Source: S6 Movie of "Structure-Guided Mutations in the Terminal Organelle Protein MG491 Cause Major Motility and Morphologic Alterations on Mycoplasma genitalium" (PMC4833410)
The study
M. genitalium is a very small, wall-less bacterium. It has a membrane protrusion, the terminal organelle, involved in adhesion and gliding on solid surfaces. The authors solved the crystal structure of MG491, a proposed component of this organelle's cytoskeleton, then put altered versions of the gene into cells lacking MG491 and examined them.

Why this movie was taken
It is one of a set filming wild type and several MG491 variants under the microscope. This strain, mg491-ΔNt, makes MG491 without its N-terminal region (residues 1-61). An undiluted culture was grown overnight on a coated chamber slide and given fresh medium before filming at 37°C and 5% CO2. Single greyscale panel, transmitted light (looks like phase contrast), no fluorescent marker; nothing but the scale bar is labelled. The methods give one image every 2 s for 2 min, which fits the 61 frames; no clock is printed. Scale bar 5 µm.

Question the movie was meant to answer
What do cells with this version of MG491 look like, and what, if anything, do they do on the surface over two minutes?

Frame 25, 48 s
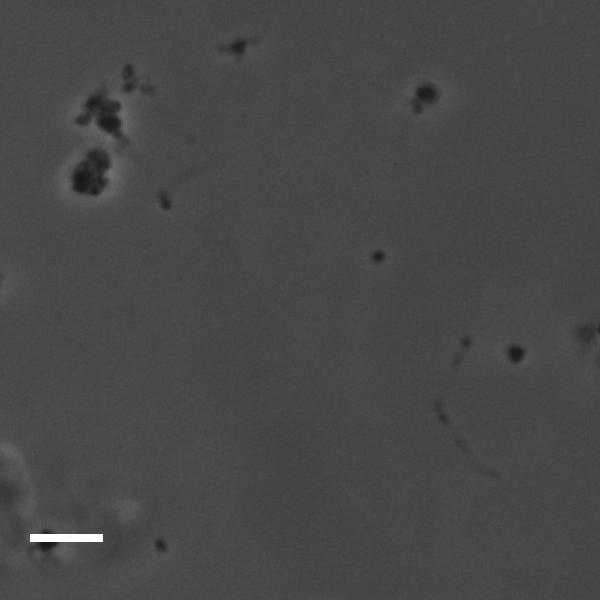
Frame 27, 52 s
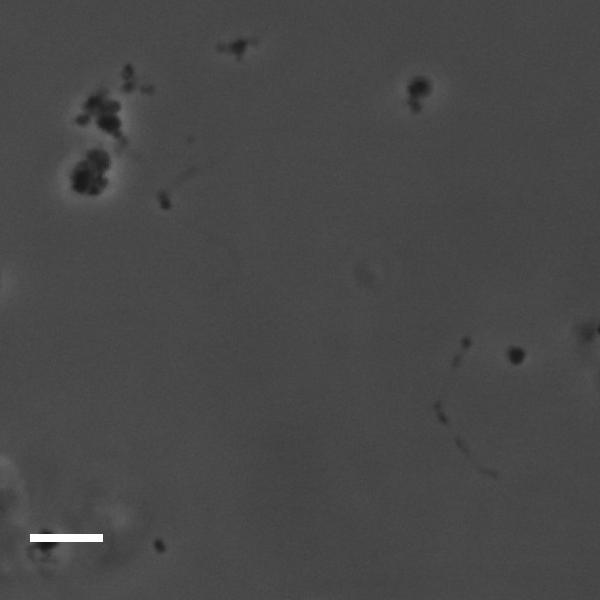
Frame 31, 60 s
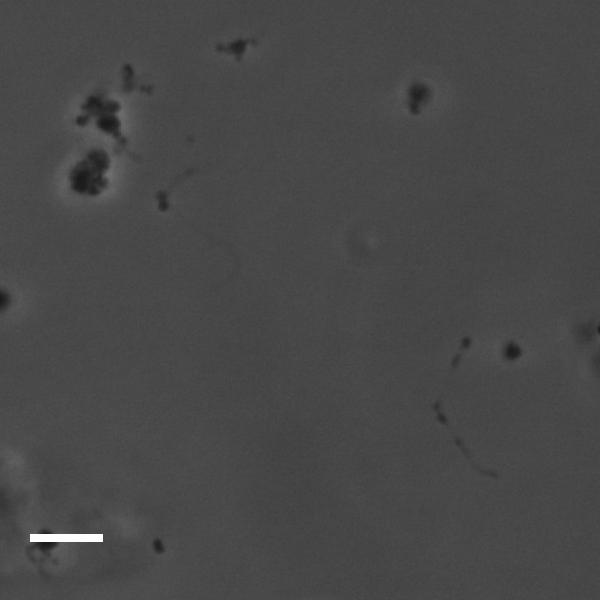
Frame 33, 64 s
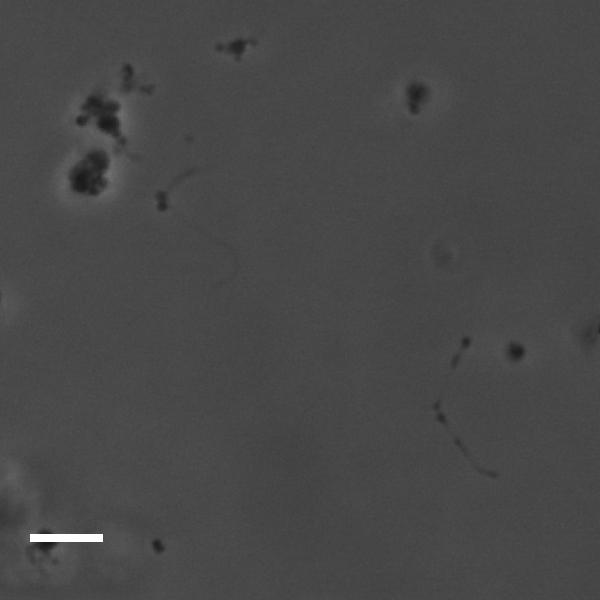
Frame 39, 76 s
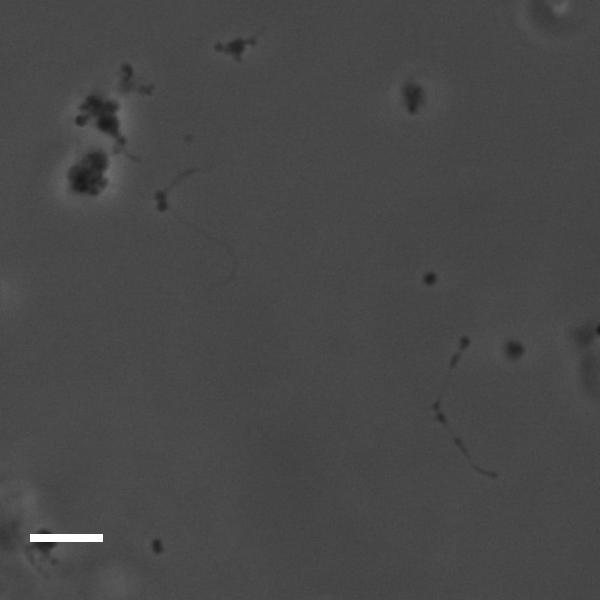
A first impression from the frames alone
The 'free' floating cell may be held on a long, unseen tether. The notes read this body as freely diffusing, because its 2 s steps (rms about 1.8 µm by eye on the contact sheets) fit a cell-sized particle. Those steps imply D of about 0.4 µm²/s, so a free body should typically end about 11 µm away in 76 s. From 44 to 120 s it instead stays in a patch about 6-8 µm wide and ends only about 4 µm from where it was. Its spread along each axis is roughly half that expected of a free walk. It also stays close enough to focus to be found in most sampled frames, and no second similar body appears in the open area beside it. By my rough estimate, gravity is far too weak to hold so small a cell near the glass. Threads of about 9-10 µm are visible elsewhere in this field, so a cell hanging on a similar strand of a few µm, invisible while moving and out of focus, is a reasonable guess. If so, incomplete separation would be more common than the visible threads suggest. In the first 44 s the body did move several µm, so a late attachment or chance are alternatives.

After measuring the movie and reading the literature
Floating cell lingers; a tether is unproven
One mycoplasma cell floating just above the glass drifted freely for 44 seconds and then stayed within about 6 by 8 µm for 76 seconds, which could be a hidden leash or simply a random walk that happened to stay put, and this single cell cannot decide.

First what is missing: nobody can pull on this cell, stain a strand or film longer, and there is only one such cell (1 of 1 in this movie, 0 of 5 other movies). The cause is therefore untested.

Cells making MG491 without residues 1-61 grow long threads (Fig 7g), do not glide and do not measurably bind red cells. One body the size of a single cell floats in the open area. The first reader suggested it hangs on an unseen thread.

The motion is as described. The body is present in 61 of 61 frames. For 44 s it covers 9 µm like a free particle. For the next 76 s it stays within 6 by 8 µm, ends 3.7 µm away, and its mean squared displacement levels near 15 µm² after about 30 s. Drift and the way position is measured do not produce this.

Whether it is held is undecided. Had those 76 s been chosen beforehand, a free walk would be so compact in 0.3-1.2% of cases. They were chosen afterwards; searching free walks for their most compact stretch gives 2-9%. The whole track is ordinary (p 0.21-0.37), and the tendency to step back to the centre does not survive the same correction.

Several results go against chance. Free walks are both this compact and this low in only 0.4% of runs, though both features were picked after seeing the track and the height scale is inferred. A leash starting at 44 s matches the motion about eight times better, but that grants it its start time; and my test would miss most leashes of 5 µm or longer (power 0.11-0.33).

Other results go against a leash. None of 11 near-focus frames shows a thread. That test is moderate: planted threads as dark as the visible one were found in 24 to 35 of 55 trials at 2.4 µm, and faint ones almost never. No anchor spot is visible. The patch centre shifts by 2 µm. The cell rises highest near the end, and height does not pull it toward the centre. Attached wobbling cells here behave differently, levelling within one frame below 1 µm².

The paper does not mention this cell in its text, Figs 7-8, Table 3 or S6 Fig. Elastic strands between wall-less cells are already known in Listeria L-forms. I judge free diffusion with a chance lull most likely, about 65%, a late leash about 22%. Nothing can be said about how many cells in this strain remain joined.

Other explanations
1. Cell caught at about 44 s on an unseen flexible thread (about 22%). For: lateral spread, MSD and step matched about 8 times as often as by free diffusion (0.088 v 0.0115; with height 0.036 v 0.0042), lengths about 4-9 µm; a 4 µm tether gives the observed compactness within 20% in 0.59 of runs v 0.08 for free walks, 5 µm 0.39, 6 µm 0.23, 8 µm 0.18. All of these grant the tether its start time. Threads exist in this field and in Fig 7g. Against: no capture event, thread or anchor seen; the patch centre shifts about 2 µm; the inferred maximum height of about 8 µm would need a strand of about 8 µm or more, for which the lateral advantage is only about twofold; height and radius unrelated. Limits: the thread test is only moderately sensitive. Planted threads 2.4 µm long with the contrast of the visible one were found in 24/55 (contrast -1.3) and 35/55 (-1.7) trials, 1.4 µm ones in 13/55 and 29/55, and faint ones (-0.8) in 2/55. A fainter, moving or out-of-focus strand is not excluded. The window test itself has power 0.61 for a 4 µm tether and 0.11-0.33 for 5-10 µm, so failing to reject free motion is weak evidence against a long one.
2. Tethered throughout (about 3%): track spans 14.7 x 12.4 µm and MSD never levels.
3. Convection or a locally viscous patch (about 7%): untested, one body only.
4. Several bodies swapping (about 2%): one body in 61/61 frames.
5. Tracking artefact (about 1%): core and disc-centroid tracks agree.
Gravity: sedimentation length tens of µm (inference), too weak.

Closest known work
PMC5123018 (opened, passages), nearest: Listeria L-forms stay linked by elastic membrane strands, one stretched from 0.3 to 28 µm and shortening again to 2.2 µm; strands move by Brownian motion. Same: wall-less cells on flexible strands. Differs: other organism, strands stained and seen. Only the organism and an inferred, unseen leash would be new here.
PMC5491521 (opened, passages): confined Brownian motion and levelling MSD of bacteria adhering through tethers, amplitudes tens to about 300 nm, on the surface; here µm-scale.
PMC4833410 (opened): same strain and movie; filaments and non-motility only.
PMC8475190 (opened, passages): M. genitalium division mutants, filamentation and cells stuck in cytokinesis; no floating tethered cell in passages read.
PMC2759538 (opened, passages): nothing relevant found.

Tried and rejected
"Not real" here means confinement beyond chance is not demonstrated; the track itself is real. Missing and impossible to run here: flow, membrane dye, longer recording, a second body. First automatic track lost the body in frames 14-17 and 56-61, corrected and rechecked. Height proxy uncalibrated; objective not stated. First wobble controls failed, redone: attached wobblers level at once at about 0.2-0.7 µm². First thread control was inflated by neighbouring cells and suggested far too much sensitivity; replaced by planted threads, which lowered my confidence in the negative. Wall drag was not modelled in the simulations.

